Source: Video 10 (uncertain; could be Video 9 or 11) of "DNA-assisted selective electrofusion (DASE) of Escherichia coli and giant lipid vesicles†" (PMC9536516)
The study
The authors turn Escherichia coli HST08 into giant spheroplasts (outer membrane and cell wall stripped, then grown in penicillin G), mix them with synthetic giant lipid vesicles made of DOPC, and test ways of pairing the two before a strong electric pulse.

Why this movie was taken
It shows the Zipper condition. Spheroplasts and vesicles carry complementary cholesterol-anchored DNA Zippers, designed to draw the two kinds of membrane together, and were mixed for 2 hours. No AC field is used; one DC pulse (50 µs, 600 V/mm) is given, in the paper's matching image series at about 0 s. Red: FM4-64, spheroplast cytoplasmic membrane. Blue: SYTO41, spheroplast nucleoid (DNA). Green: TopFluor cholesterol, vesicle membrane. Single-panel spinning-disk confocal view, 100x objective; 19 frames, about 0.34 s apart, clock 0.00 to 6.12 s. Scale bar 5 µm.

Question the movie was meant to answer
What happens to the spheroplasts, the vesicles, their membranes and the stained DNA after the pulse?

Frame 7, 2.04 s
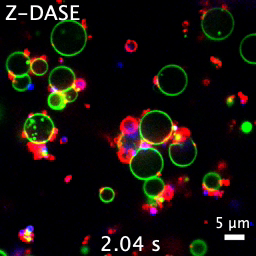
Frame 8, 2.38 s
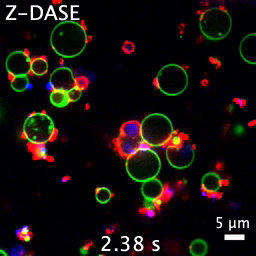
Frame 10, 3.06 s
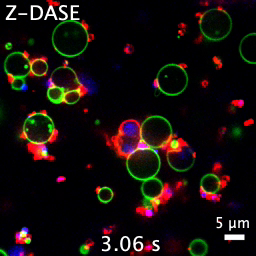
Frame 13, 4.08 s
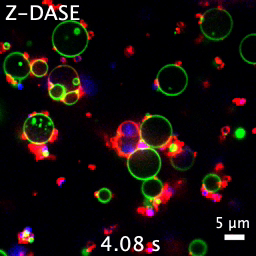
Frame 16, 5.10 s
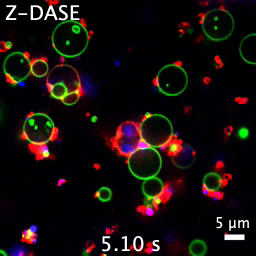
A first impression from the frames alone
A nearly whole nucleoid may have moved from the lower spheroplast into the small vesicle's place. Seen: before the change the order is spheroplast, small vesicle, spheroplast. By frame 8 the lower SYTO41 body sits about where the vesicle was, while the lower spheroplast's old position holds mainly irregular FM4-64 material. The upper nucleoid moves less far from its old site. Later both SYTO41 bodies look like compact discs, not a spread cloud. Inference: this could be one spheroplast emptying its nucleoid almost intact into one vesicle, with the upper spheroplast only a close neighbour. The notes treat it more as a three-body merger. The alternative is that the vesicle burst and the spheroplasts moved or swelled into its space, which would also explain the missing TopFluor.

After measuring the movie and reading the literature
Two bacterial spheroplasts may have merged through one vesicle
After the electric pulse, in one of one such clusters, a small synthetic vesicle joined the wall-less bacterium below it and probably also the one above; the lower DNA body, which seems to jump into the vesicle, mostly moved inward with its own end of the shrinking merged body, and the most striking frame is distorted by colour timing.

The tests that would decide this, a dye in the vesicle lumen and a z-stack, cannot be run on the movie. What follows concerns one cluster (1 of 1) in one optical plane.

Before the change a small TopFluor vesicle lies between two spheroplasts. Between frames 6 and 8 its walls facing the spheroplasts disappear, one FM4-64 outline comes to enclose both SYTO41 bodies, and the lower body moves about 2.2 µm towards the vesicle while the upper moves about 1.1 µm. The core of the observation is there.

Two measurements change its meaning. First, the merged body shortens: its outer walls, 42 px apart before, are 33 px apart in frame 8. About 5 of the 8.5 px moved by the lower nucleoid is retraction of its own wall; about 3 px (0.8 µm) is real movement towards the vesicle, and this part favours the first reader. It ends at the lower edge of the vesicle's old place. Second, the colours in frame 7 do not match in time: a patch stained red and blue moves 0.16 px in red but 1.62 px in blue, and red catches up in frame 8. Frame-7 red over frame-6 blue looks unfused. The empty-looking lower shell in frame 7 is thus largely a timing effect. Against a clean lag, a second patch at lower left shows none in y, and the septum in red has already dropped from 248 to 211.

From frame 8, two red septa of about 245 and 228 have become one band of 111, then 84, over a lumen of about 60, and SYTO41 between the bodies has risen about threefold. Inference: the lower spheroplast fused with the vesicle (about 88%), and the upper probably did (about 65%). The band that remains, and the rounded upper lobe, keep the two-body version alive. "Nearly whole" holds early, but the stained fraction widens from 0.32 to 0.53, and total blue dips 18% before recovering.

The paper already shows this event: Fig. S3, Supplementary Video 11, with an arrow on the cluster, as spheroplast-vesicle fusion. Fig. S5 plots DNA staying to one side in another hybrid. Left as new is only the three-body reading. I saw no second case in 5 other movies, and compact DNA at the end in only 1 of 3 other Z-DASE hybrids. How the joining was caused is untested.

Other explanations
1) First reader's version: only the lower spheroplast fused and its nucleoid entered nearly intact, the upper a neighbour. For: larger lower movement, 0.8 µm gain over its wall, residual band, upper lobe still rounded. Against: band falls 245 to 111 to 84; upper nucleoid dims (mean 189 to 129) and shifts to the gap at the same time; wall retraction covers about 5 of 8.5 px. About 23%.
2) Vesicle burst, spheroplasts swelled or moved in. For: fast TopFluor loss. Against: two closed red walls should lie between the nucleoids; only one weak band does. About 8%.
3) Colour timing or display alone. Explains much of frame 7, but the rearrangement lasts to frame 19. About 3%.
4) Focus change: neighbouring large vesicles stay crisp. Against that, the fitted radius of the upper one falls by 1.6 px by frame 9 (16.8 to 15.2), so a small plane shift is not excluded; it would not remove septa. About 1%.

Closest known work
Nearest: PMC9536516 (source, opened), which pictures this same event as GS-GV fusion in Fig. S3. Left as new: only the three-body reading and the timing caveat. PMC6078950 (opened, passages only): E. coli protoplasts fused with lipid bilayer chambers; same idea of a wall-less cell joined to a synthetic compartment; no nucleoid imaging in the passages read. PMC6463199 (opened, passages only): giant E. coli protoplasts hold much DNA; background. PMC4167692 (abstract only, not opened): vesicle-HeLa electrofusion moves micrometre-sized objects; different cell and direction.

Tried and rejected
Channel lag in three NSE movies from whole-field shifts: poor correlations, inconclusive. In Z-DASE other6, frame 7 already shows the red shell opened with stain inside, so the frame-7 mismatch is not a constant of all movies; pulse timing may differ. Compact DNA as a Z-DASE property: rejected, since areas were 0.63, 0.57, 0.15 (Z-DASE) and 0.83, 0.53, 0.74 (NSE), overlapping, with size and stain confounds; my earlier wording of 2 of 2 movies by eye is withdrawn. Repeated or spliced frames: none, every frame differs from the last. Seven literature searches gave no closer case; the search covers titles and abstracts only.

